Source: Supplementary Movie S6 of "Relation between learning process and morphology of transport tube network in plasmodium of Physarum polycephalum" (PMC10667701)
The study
The authors repeatedly offer plasmodia of the slime mold Physarum polycephalum, a giant single cell with an internal network of transport tubes (veins), an agar bridge containing the aversive chemical quinine, and ask how the network relates to habituation.

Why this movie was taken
It is the Day 5 test after four daily quinine-bridge trials. In each panel the start block (bottom, nutrient agar carrying the plasmodium), the bridge (middle square, 18 mm, 0.5 mM quinine) and the goal block (top, nutrient agar) touch. Panels, left to right, show the start block placed intact; cut in a Y shape and healed before placement (cutoff); rotated 90° (horizontal); rotated 180° (reverse). Grayscale transmitted yellow light, no fluorescent marker; images every 5 min. The printed clock is stage time in minutes, with 0 defined as the onset of bridge crossing. Scale bar 5 mm. The fourth panel is black in the last frame.

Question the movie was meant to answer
Does cutting or reorienting the network on the start block affect how, and how fast, the plasmodium crosses the quinine bridge, compared with the intact block?

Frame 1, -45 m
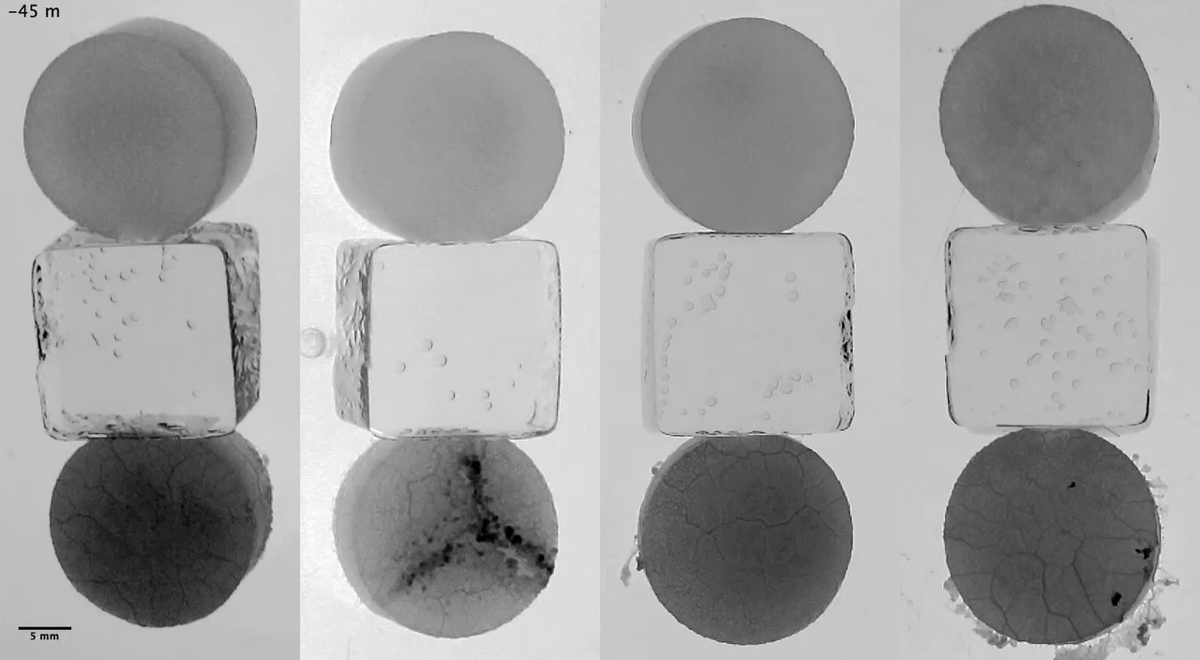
Each start block carries one Physarum plasmodium, a single multinucleate cell spread as a thin sheet and threaded by veins. In Physarum generally, actomyosin in the vein walls contracts rhythmically and shuttles cytoplasm back and forth. Net flow feeds an advancing front, while well-used veins tend to thicken. Quinine normally makes the front hesitate, and repeated exposure weakens that aversion (PMC10770251). This test asks whether the habituated cell's crossing depends on how its existing veins are connected and oriented toward the bridge.

All four cells are still confined to their start side: the bridges hold only droplet- or bubble-like marks, and no veins or fronts are visible on the goal blocks. Branching veins stand out on the start blocks because thicker cytoplasm lets less of the light through. In the rotated cell, a prominent vein runs roughly parallel to the bridge edge; in the reversed cell, stout veins lie in the half away from the bridge. The cut cell has dense clumps along the Y-shaped wound, probably cytoplasm gathered or gelled during healing, with fine veins in the sectors between. Whether flow has reconnected across the wound cannot be judged from one frame. Small lobes fringe some blocks, especially the reversed one, and are probably plasmodium spilling over the edge.

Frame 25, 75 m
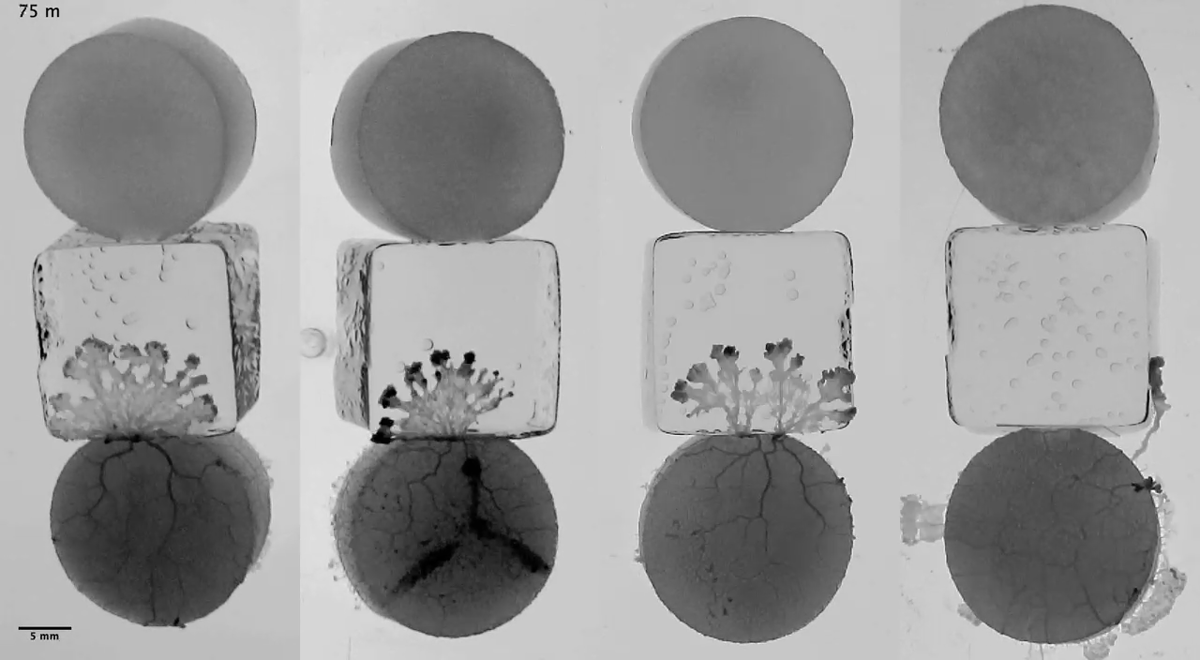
The intact, cut and horizontal plasmodia have now committed to the bridge, each sending a fan 8-9 mm, about halfway across. Before that, thick lobes swelled and faded elsewhere on the blocks, probably competing fronts that lost cytoplasm to the winner. Between about 15 and 35 min, compact buds at the contact opened into fans. Their tips stay dense while the sheet behind thins into strands, as expected when cytoplasm is pumped forward and flow carves channels.

Behind each fan, start-block veins now converge on the contact, even in the horizontal cell, whose prominent vein ran parallel to the bridge. Flow toward the front probably thickens these routes, so initial orientation is not binding. The cut cell's wound stays dense, yet veins from both flanking sectors feed its fan.

The reversed cell instead spreads off its block and sends a strand alongside the bridge, leaving the top bare. Quinine avoidance or its vein layout could explain this.

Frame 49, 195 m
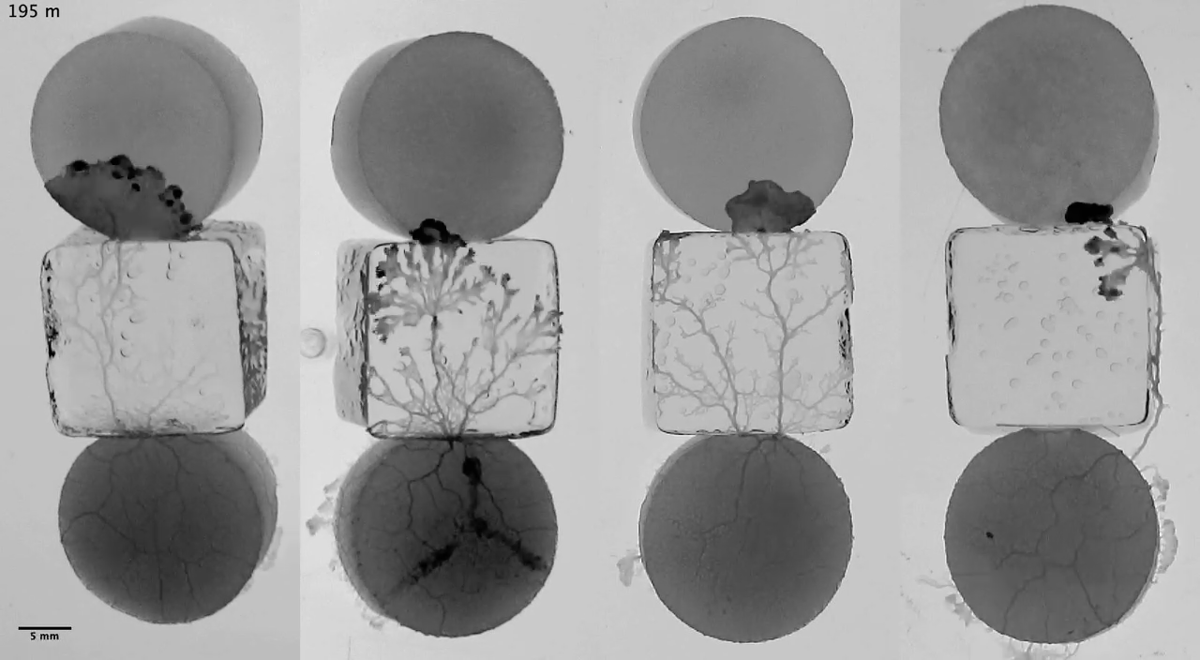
All four plasmodia have now reached the nutrient goal, and the intact and horizontal cells are turning exploratory fans into transport lines. The intact cell arrives first, by 140 min, then the horizontal cell by 170 min; the cut and reversed cells follow between 185 and 195 min. On the goal the intact cell spreads as a broad, dense sheet with budding edges, probably because nutrient agar attracts it and lacks quinine. Meanwhile its losing bridge branches fade, as expected if flow sustains used tubes and unused ones are withdrawn.

The cut cell stalls from about 110 to 145 min, some 60% of the way across. From 150 min its leading stub and several side branches reopen together; the leader becomes a fan and covers the rest within 40 min. Its wound stays dense, so poor supply could have limited the front. However, in the study's quinine-free Day 5 record a cut cell crossed in about 90 min, so a cut alone need not slow crossing, and renewed quinine hesitation fits at least as well.

The reversed cell advances along the bridge's side at about 7 mm/h, much like the cut cell's fan before its stall. It nears the far corner by 160 min, then spends 25-30 min rounding it, fanning onto the top only there: a detour, neither a refusal nor slow migration. One cell per treatment cannot establish the ranking.

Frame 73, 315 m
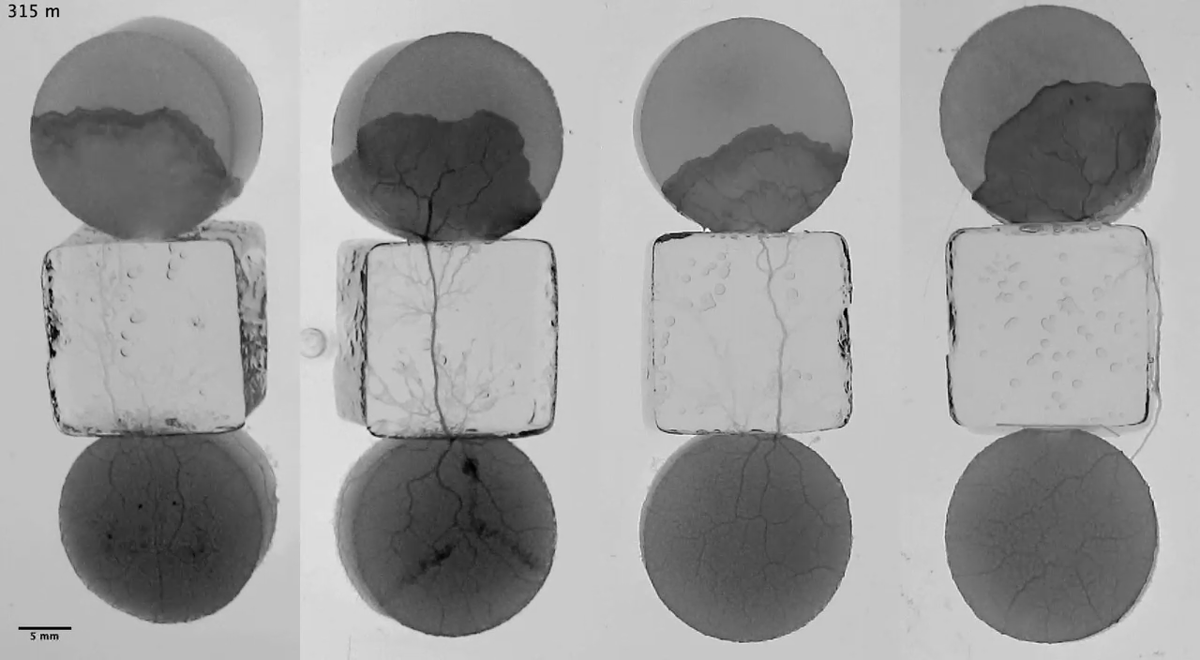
All four plasmodia are now colonising the goal while cutting their bridge networks down to few supply tubes. In the horizontal cell two trunks coexist until about 275 min, then one nearly vanishes and the other persists. In the cut cell side branches pale around one thickened vein, which by 285-295 min ramifies into the goal sheet. The intact cell's bridge veins are already faint by about 255 min. Flow reinforcing one path while rivals lose cytoplasm would explain this; in Physarum, average flow shapes veins over 10 min and more (PMC10234634). The faint traces left behind may be slime or thin remnants.

On nutrient agar, dense budding lobes merge into continuous sheets, first in the intact cell by 225 min and in the reversed cell by about 285 min. The cut and reversed fronts then move without stopping, mostly at 3-5 mm/h, the reversed cell still linked along the bridge's side. The intact front gains only about 5 mm and halts near 305 min. The horizontal front moves in steps: it rests near 190-225 and 265-290 min, its rim thickening, then surges. Late arrival therefore did not mean weak colonisation.

Most lobes spilled off the start blocks disappear, and the cut cell's wound thins, suggesting that stored cytoplasm is being mobilised. The growth of its goal sheet argues against a lasting supply block. By 315 min a few dark knots, probably local heaps of cytoplasm, appear on the intact cell's start block.

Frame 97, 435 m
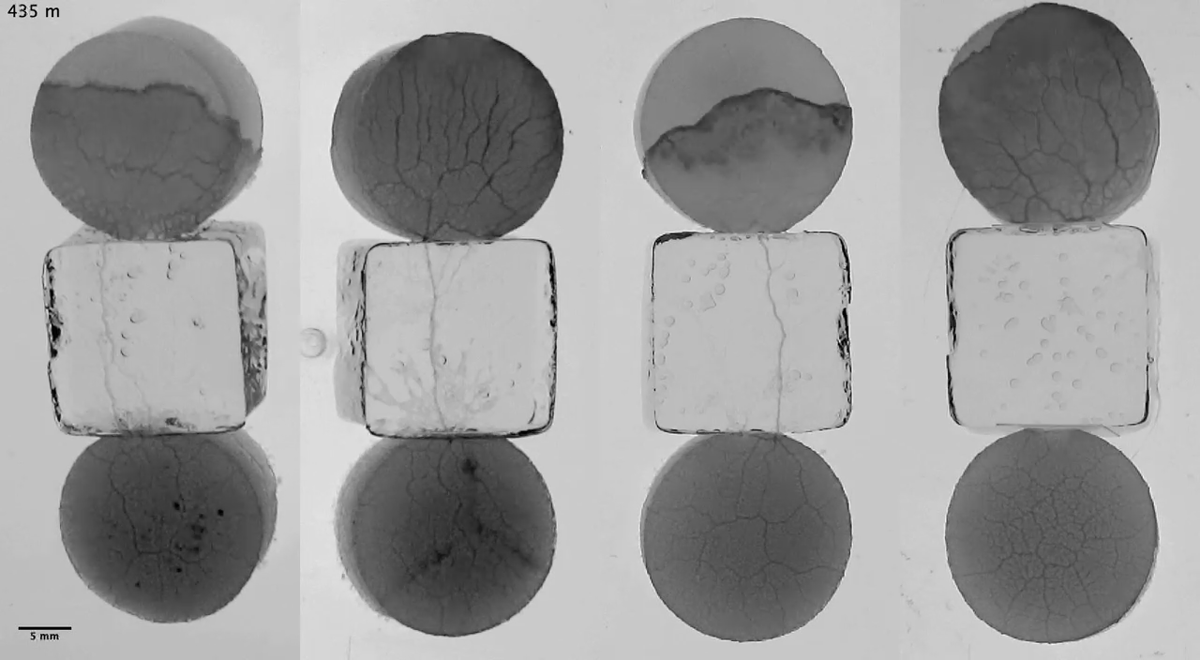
The late-arriving cut and reversed plasmodia now finish occupying the goal while winding down the bridge supply that launched them. Their sheets advance about 7-8 mm without a pause; by 435 min the cut cell's reaches the far edge, and the reversed cell's leaves only a small gap on one flank.

In the cut cell, the goal trunk is thickest near 355 min. It then fades with the bridge vein while long parallel veins form behind the front, so cytoplasm already delivered is probably being redistributed locally. The reversed cell's side strand fades early, by about 355 min, yet its sheet keeps spreading; the strand has probably emptied or broken. Its start-block veins become a polygonal mesh, fitting the loss of one dominant outflow direction.

The intact and horizontal fronts gain only 2-4 mm, and they do so in bursts. The intact cell surges at about 345-370 min and then rests; the horizontal cell rests at about 335-370 min and surges at 380-405 min. Rims darken during the rests, so cytoplasm probably piles up at a stalled margin before breaking through. Physarum contractions last 1-2 min (PMC10234634); 5-min images may alias these, but aliasing would not make a front stop for half an hour. The horizontal cell keeps its bridge trunk. Crossing order therefore does not predict colonisation rate here.

On the intact start block, knots wax and wane, with new clusters near 375 and 435 min.

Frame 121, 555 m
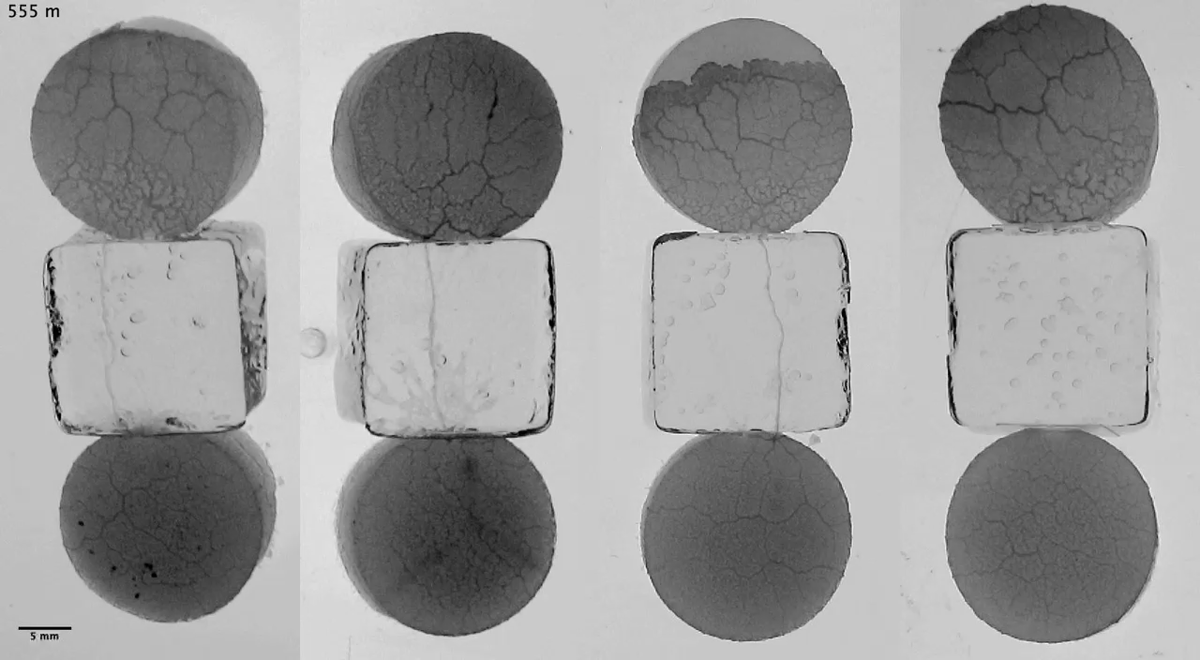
The plasmodia now shift from conquering the goal to reorganising within it. The intact cell fills nearly all its block and the reversed cell completes its far margin. Only the horizontal front is still well short of the edge, having gained about 2-3 mm.

The intact and horizontal fronts both advance in steps. In the horizontal cell a dense rim at 455 min sprouts scalloped lobes by 475 min, smooths, condenses again by 515 min and buds again by 535 min. In the intact cell surges near 445 and 515 min are separated by a rest at 470-490 min with a dense rim. Since reaching the goal, surges in both cells have recurred about every 60-90 min. Cytoplasm probably accumulates against a stiff, gelled margin, then pushes through weak spots. This is far slower than Physarum's minute-scale contractions, and true standstills between surges cannot come from sparse sampling.

Behind the fronts, sheets coarsen into looped veins, and fine perforations stand out near the bridge, most clearly in the intact, horizontal and reversed cells. Local thinning while flow keeps selected channels would explain this. The reversed cell develops a stout transverse vein, showing that its routes no longer follow the direction of arrival.

The horizontal bridge trunk persists, while the cut wound fades further. On the intact start block, clusters of dark knots form, fade and reappear elsewhere, near 495 and 555 min.

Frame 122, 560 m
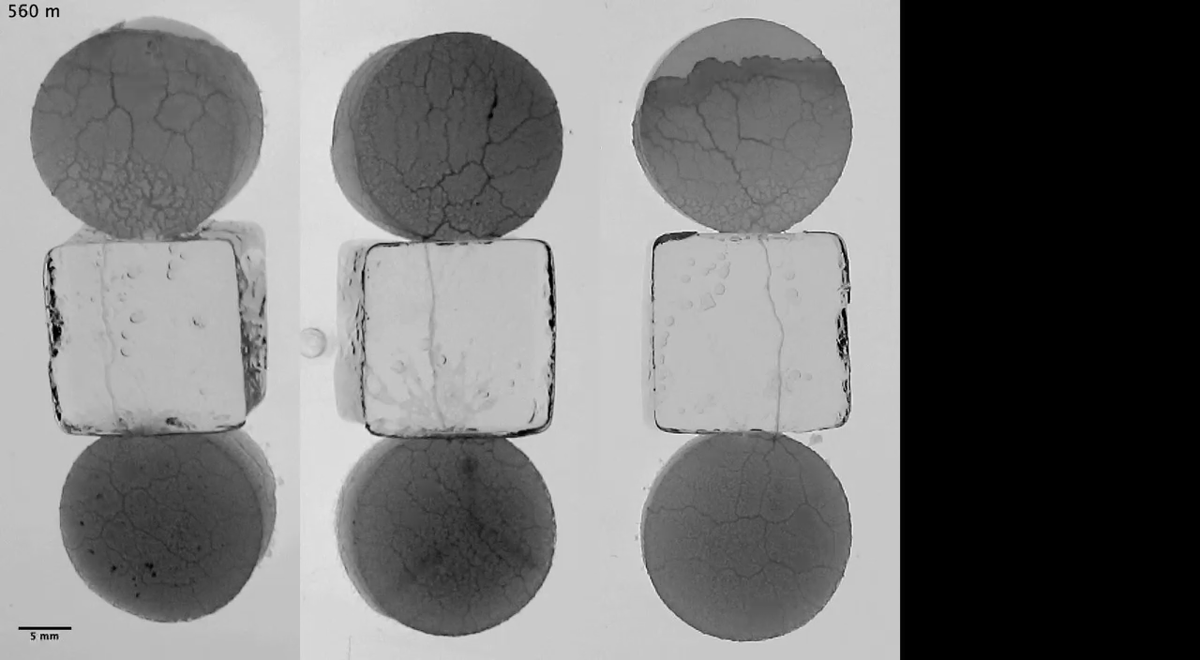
The three plasmodia still in view keep their overall layout over these 5 minutes, so this is local redistribution of cytoplasm rather than a new phase. The horizontal cell's front barely moves, but the sheet behind its rim looks smoother and more evenly dense while the goal trunk stays distinct. Cytoplasm has probably filled the margin between budding steps, though one sampling interval cannot separate that from a contraction cycle. The intact cell's mesh near the bridge and the cut cell's long veins also persist, with only small changes in calibre.

Each of the three keeps a line across the quinine bridge, clearest in the cut and horizontal cells and faintest in the intact cell; whether these lines still carry flow is unknown. The reversed cell's record simply ends, so its blank panel says nothing about its fate.

Overall, cutting or reorienting the start network did not prevent crossing. The cut and reversed cells arrived later, but single cells cannot show that their vein layout caused the delay.

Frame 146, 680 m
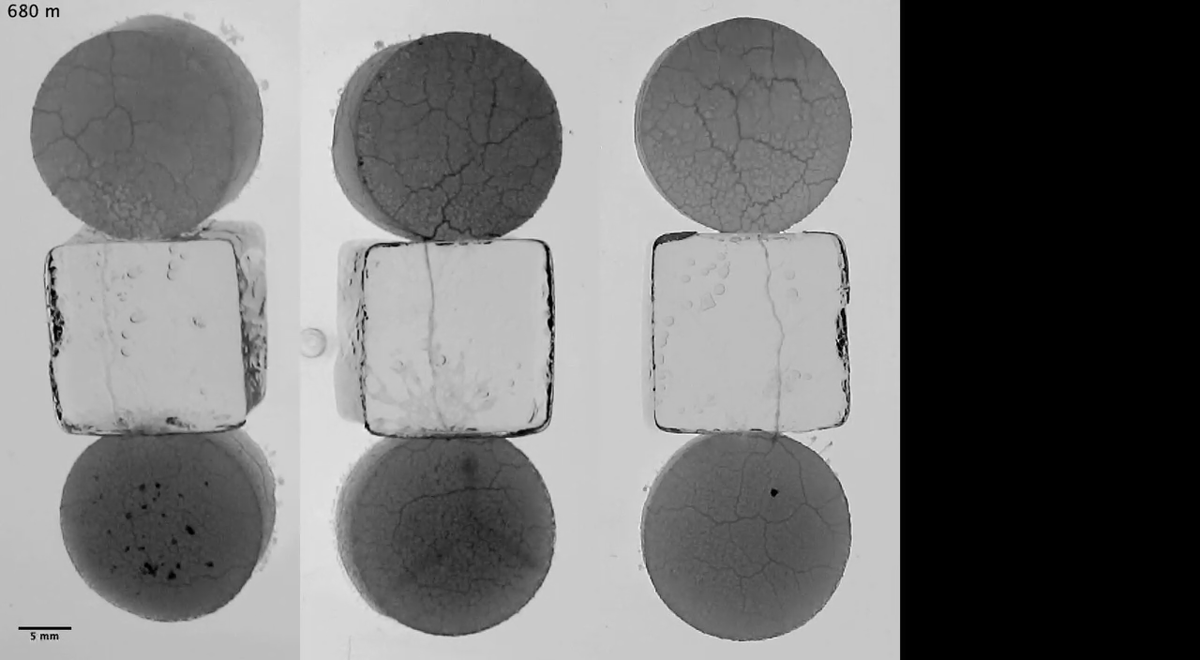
The horizontal plasmodium now completes its goal block, so all three remaining cells have occupied the food and are mainly remodelling. Its front moves in another step: the scalloped margin smooths by 580 min, nears the far edge by 600-620 min and fills it by 640 min. The intact cell closes its last gap at the far margin by about 590 min. The horizontal cell's veins fade strongly at 580 and again around 640 min, then reappear along much the same routes, so the channels probably persist while cytoplasm spreads between sheet and veins. Perforations spread from the bridge end across much of its sheet, leaving a few stout veins, as expected if cytoplasm drains from the sheet into selected channels.

The cut cell replaces its parallel goal veins with a looped network. On its start block, an arched vein now crosses the fading wound, suggesting the sectors are connected, though flow is unproven.

The intact cell's goal veins thin, while the dark knots on its start block become larger and more numerous from about 610 min. Knots also form along the cut cell's goal margin at about 600-630 min and shrink by 650-670 min, and one appears on the horizontal start block by 680 min. They are therefore not specific to one treatment or block. These are probably local heaps of cytoplasm; their cause is unclear. Faint lobes beside some blocks may be renewed exploration. The horizontal bridge trunk persists.

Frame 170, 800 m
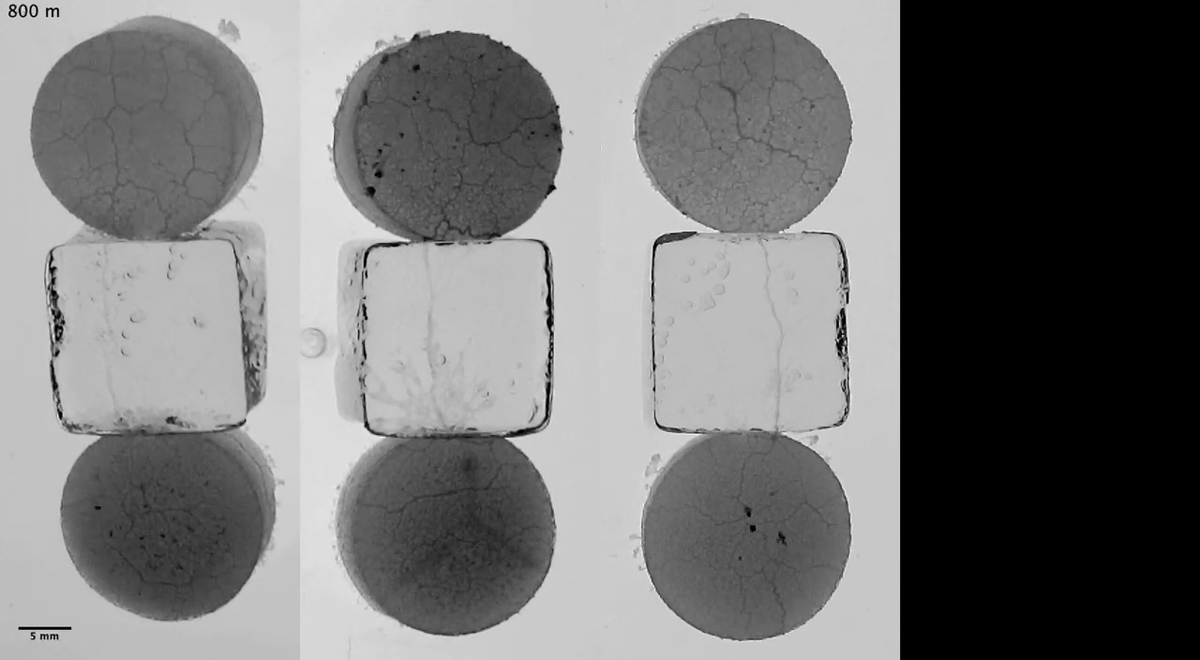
With the food occupied, the plasmodia now rearrange cytoplasm internally and probe outward from the blocks. The intact cell briefly thickens a long goal vein at 700 min. The vein then thins to a dense knot at 720-740 min, which is gone by 780 min, so cytoplasm probably pools in a swollen segment and drains back. The cell's start-block knots shrink over the interval, and a few appear and fade on one flank of its goal. On the horizontal start block, a large cluster forms within 5-10 min at 765-770 min. The cut cell's goal knots return from about 760 min and multiply. The knots are therefore reversible heaps that swell quickly; local stiffening or converging flow could form them.

The intact cell's perforated zone near the bridge largely fills in and a polygonal vein mesh replaces it, so perforation is reversible.

The cut cell shows a second faint vein across the middle of its former wound by 765-800 min, a further sign that the sectors have joined.

Small lobes multiply around block rims, supporting renewed exploration, perhaps as food declines. The cut and horizontal bridge veins pale but stay continuous, suggesting less exchange between blocks.

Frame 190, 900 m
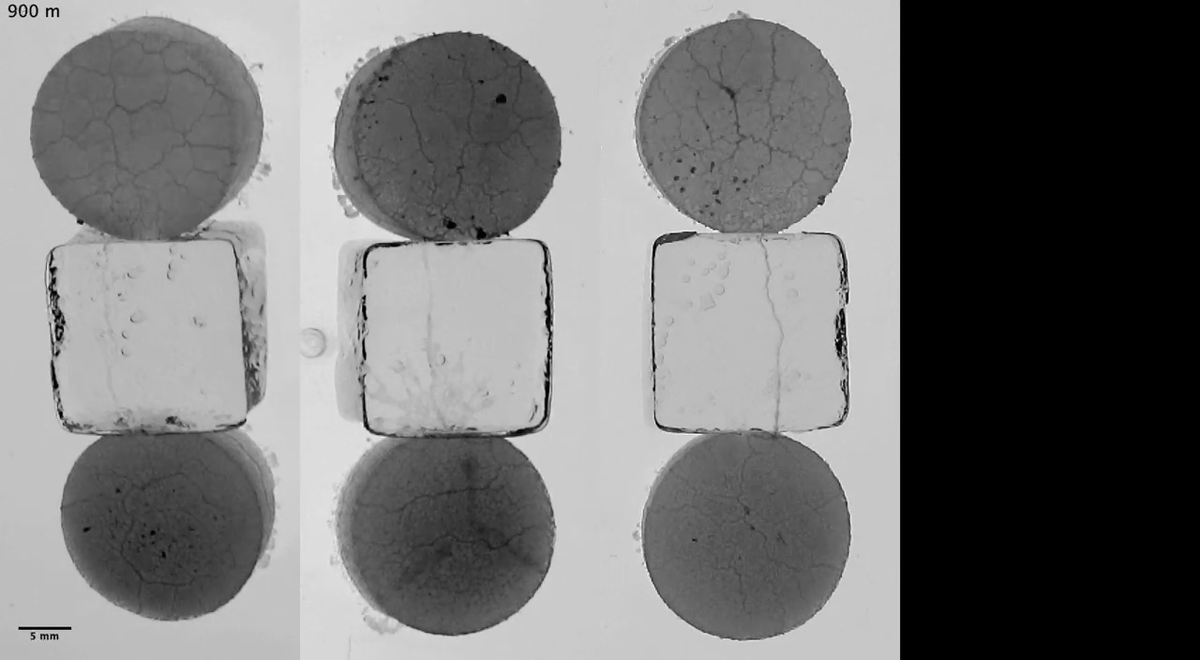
The plasmodia keep redistributing cytoplasm inside the blocks they occupy, with no new migration. The cut cell's knots crowd one flank of the goal at 815 min and shrink to small remnants by 835 min. By 840-850 min others have formed on the same flank, near the bridge and at the rim, and in the interior by 900 min. Such turnover within 15-20 min suggests repeated local swelling and drainage rather than dead or permanently gelled material. The horizontal cell's main start-block knots shrink steadily, while small knots come and go on its goal near 845 min and a denser cluster appears between 885 and 900 min; direct transfer is not shown.

Veins are also remodelled. The intact cell's goal veins become faint by 885 min, then strengthen as a polygonal mesh with partly different routes. In the cut cell the second transverse vein across its former wound thickens, further supporting reconnection.

Rim lobes grow beside the cut cell, while the intact cell's enlarge and partly withdraw, consistent with tentative exploration. The horizontal bridge trunk stays distinct and is slightly darker than in the preceding hour, whereas the cut and intact lines remain pale, so its link between blocks has not been withdrawn.

